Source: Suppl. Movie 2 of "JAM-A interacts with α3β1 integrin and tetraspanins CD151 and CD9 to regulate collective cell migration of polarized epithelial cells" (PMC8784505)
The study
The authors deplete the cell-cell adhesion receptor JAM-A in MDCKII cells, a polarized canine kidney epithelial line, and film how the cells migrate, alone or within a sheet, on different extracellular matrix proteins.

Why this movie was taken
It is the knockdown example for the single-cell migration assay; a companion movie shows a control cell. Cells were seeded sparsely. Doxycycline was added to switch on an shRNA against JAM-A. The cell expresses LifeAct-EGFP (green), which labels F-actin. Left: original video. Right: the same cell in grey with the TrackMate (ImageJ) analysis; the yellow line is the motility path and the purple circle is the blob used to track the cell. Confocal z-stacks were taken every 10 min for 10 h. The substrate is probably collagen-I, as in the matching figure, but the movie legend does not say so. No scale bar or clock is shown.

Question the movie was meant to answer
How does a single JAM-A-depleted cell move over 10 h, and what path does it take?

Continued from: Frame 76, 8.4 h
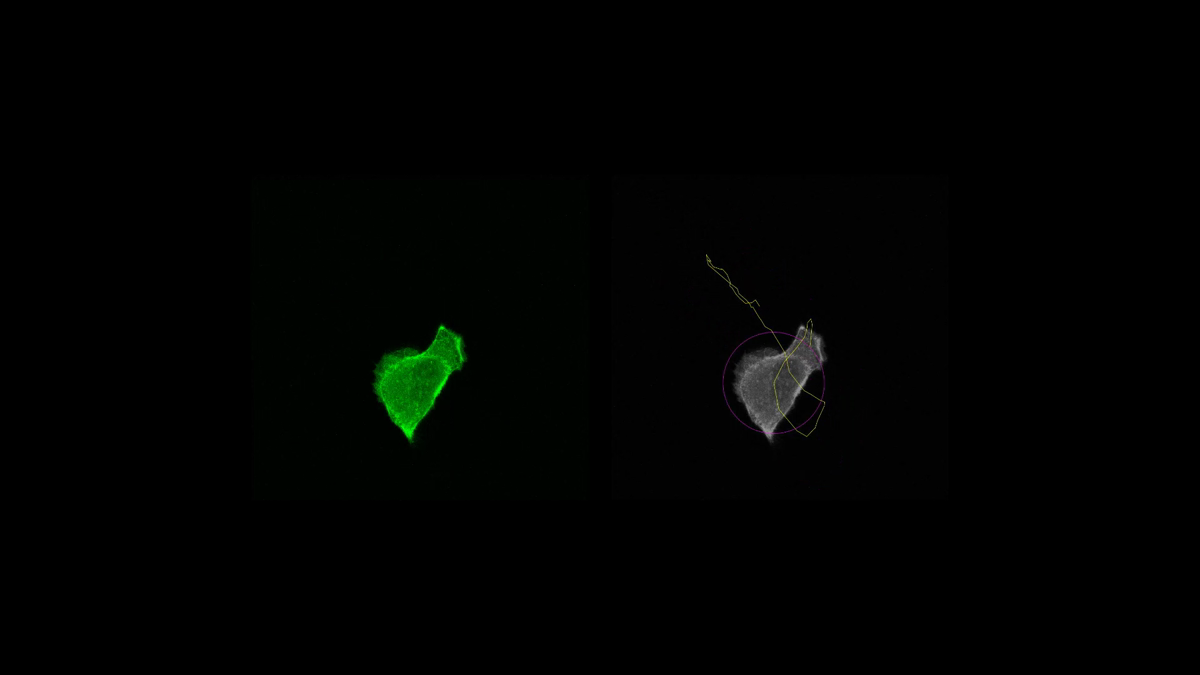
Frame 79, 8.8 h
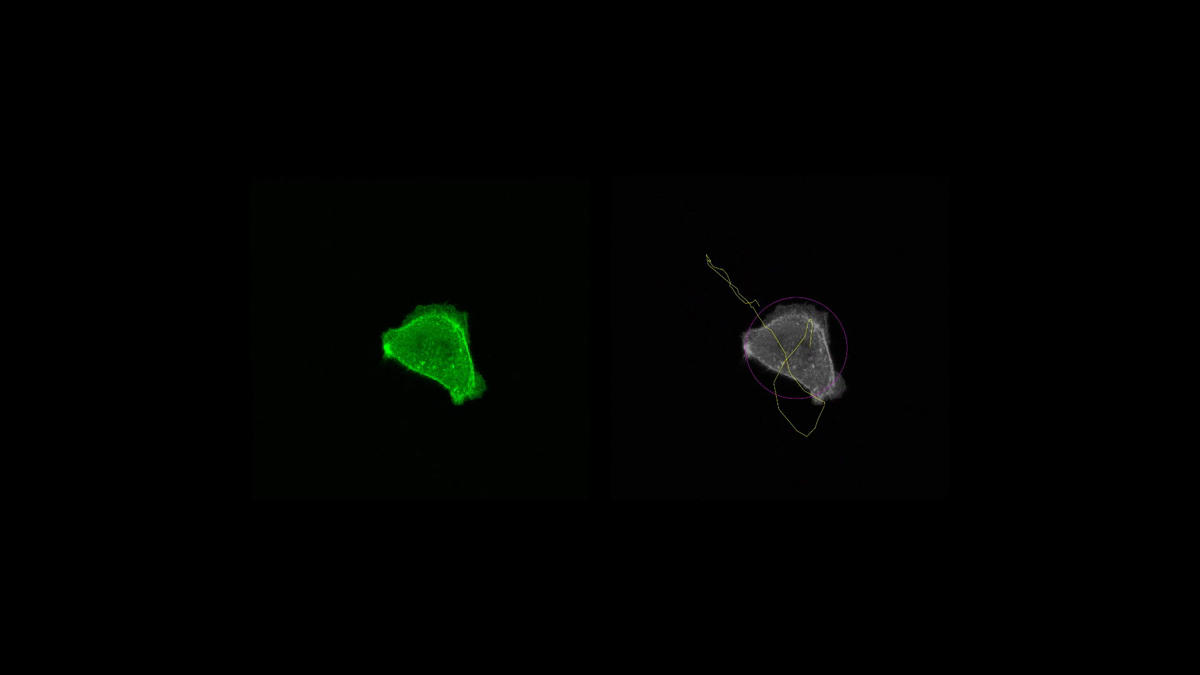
The cell turns back toward its old tail by joining that tail's lobe to the flank fan. By 8.7 h a ruffled lamellipodium fills the gap between them, making one convex front, while the straight F-actin-lined side opposite becomes a concave rear. The former tail is thus converted into leading edge. The fan's outer part stops advancing and then draws in, correcting my 8.4 h view of it as the established front.

Rear release follows in steps. The pointed remnant of the abandoned front shortens by 8.7 h, then withdraws rapidly by 8.8 h, leaving a dense, spiky LifeAct knob, probably collapsed actin where adhesions failed.

The merged front is already breaking up at 8.8 h. One part keeps advancing, but the neighbouring side flattens, loses most of its fringe and gains parallel F-actin bundles, probably contractile. Small lobes emerge beyond it at the opposite corner. The upcoming track doubles back, making these lobes a possible next front. The tracker's step combines real advance with rear collapse.

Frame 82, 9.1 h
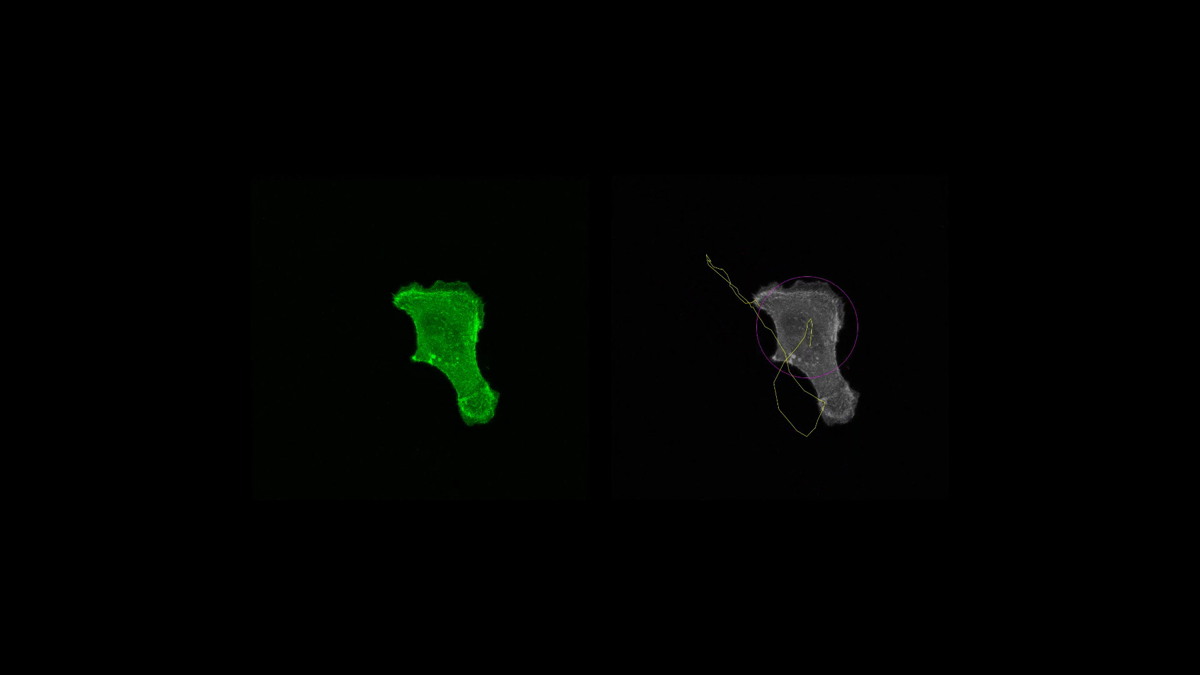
The cell sets up two opposing fronts and stretches between them. The front at the broad end advances in both 10-min steps behind ruffles. The small lobes at the opposite corner become one rounded protrusion, which extends about as fast. An F-actin band stays nearly fixed across the base of this protrusion while the neck behind it narrows between concave flanks, as expected if both ends are anchored and pulling.

Lateral release helps this new axis form. The dense F-actin knob left by the old front withdraws sharply by 9.0 h, probably as adhesions fail, then nearly stops as a small point. Bright LifeAct puncta behind it may mark remaining adhesions. A new lobe beside the advancing front becomes a spiky, actin-dense corner by 9.1 h, and a concave edge spans from it to that point.

The 8.8 h candidate front has therefore grown without yet taking over. The tracker follows the broad end, but its step is largely reshaping, and the path ahead soon reverses toward the newer protrusion.

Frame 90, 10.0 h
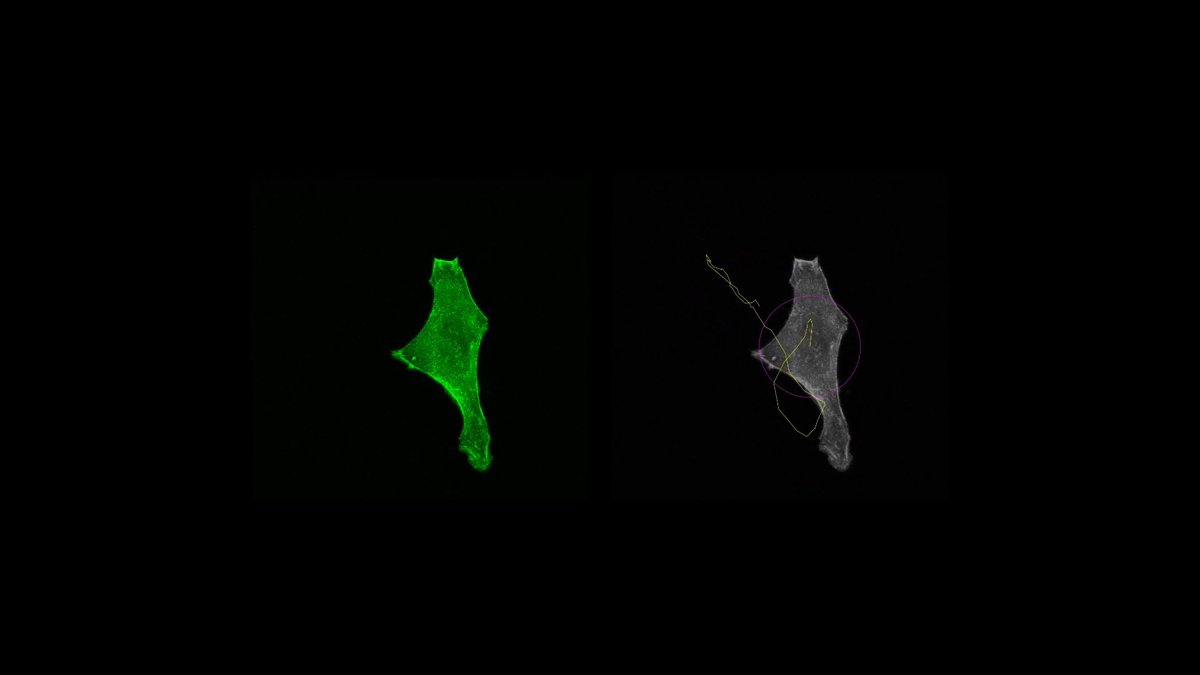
The cell ends the film still stretched between two ends, but the balance has shifted toward the newer protrusion. Both ends lengthen quickly until 9.4 h, then slow. The older front narrows from a broad ruffled edge to a small fringe by 9.7 h; at 9.9–10.0 h it withdraws slightly, leaving a concave, F-actin-lined edge between two spikes, as expected when protrusion stops and tension remains. The opposite protrusion has become a long arm that still creeps outward, with short F-actin bundles behind its fringe.

The spiky corner beside the old front retracts and is absorbed into the flank by 9.9 h, probably as its adhesions fail. The remnant of the earlier front instead grows a ruffle by 9.7 h, then becomes a sharp anchored corner, consistent with retained adhesions.

The tracker's final reversal therefore reflects redistribution more than translocation. The cell protrudes readily but repeatedly changes its front; linking that to JAM-A loss requires the control.

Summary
A lone epithelial cell crawls by coupling actin-driven protrusion to adhesion, contraction and rear release. LifeAct shows only the actin; adhesions and tension are inferred. This cell first elongated (0–1.3 h), then translocated behind one front (to about 2.7 h). It stalled by 4.0 h, stretched between two ends, and by 5.4 h had made its old rear into a ruffled leading edge. Its tail thinned, slid forward and collapsed within one interval (6.0–6.1 h), probably as adhesions failed. The cell contracted into a crescent with a concave, F-actin-lined back, its spread area about 40% smaller by 6.4 h, but one corner then stayed put and drew out into a tail by 7.0 h. It split its front, which stalled from 7.6 h, turned toward a flank fan (8.1–8.4 h) and merged that fan with its old tail (8.8 h). From 9.1 h it respread between opposing protrusions, ending three-cornered with a long arm. Protrusion was rarely lacking; a lasting choice of front was.

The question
The cell stays motile for 10 h but lacks lasting direction. It runs outward, reverses near 3 h, nearly retraces that route, passes its start, then loops and turns back near the end. Net displacement is about one-eighth of the tracked path and under a third of the final cell length. The path is answered clearly: compare 0.0, 4.0, 6.4, 8.4 and 10.0 h. Mode of movement is answered partly: some tracker steps mislead, notably 3.8–4.0 h, when the cell's centre hardly moved, while 6.0–6.1 h is tail recoil and 9.4–10.0 h mostly redistribution. In the companion control, one cell also keeps changing fronts and has little net displacement for its path, but stays closer to home: it strays at most about a third of its own diameter from its start, against about 1.2 here. Poor directionality is therefore not peculiar to this cell; greater roaming may be. Absolute speed (no scale bar) and JAM-A's role remain unanswered: one cell each, knockdown not visible. Other work points both ways: JAM-A loss reduces Rap1 activity, β1-integrin and migration in MCF7 cells, while JAM-A is reported to prevent spontaneous motility in endothelial cells (PMC3219194).

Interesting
1. The cell repeatedly recycles rear sites as fronts (4.5–5.4 and 8.4–8.8 h). Retained adhesions may keep Rac or Arp2/3 activity primed there. The reuse is clear; the mechanism is a guess. Test: image paxillin and a Rac biosensor, comparing control, knockdown and JAM-A rescue.

2. Tail collapse opens a compact, faster phase: from 6.1 to 9.1 h the cell's centre moves two to three times farther per interval than before, and slows again once the cell respreads. Less adhesive area could ease both moving and turning, though part of each step is reshaping. The association is clear in this cell, the cause unknown. Test: film at seconds with labelled paxillin and myosin II, cut a tail by laser, or vary collagen density.

3. Concave, F-actin-lined flanks mostly remain quiet, yet thin sheets spread past existing edge actin at 3.9 and 8.1 h. Bundles may bias protrusion without blocking it. Confidence is moderate for the pattern, low for causality. Test: sever bundles by laser and locally photoactivate Rac beside intact ones.

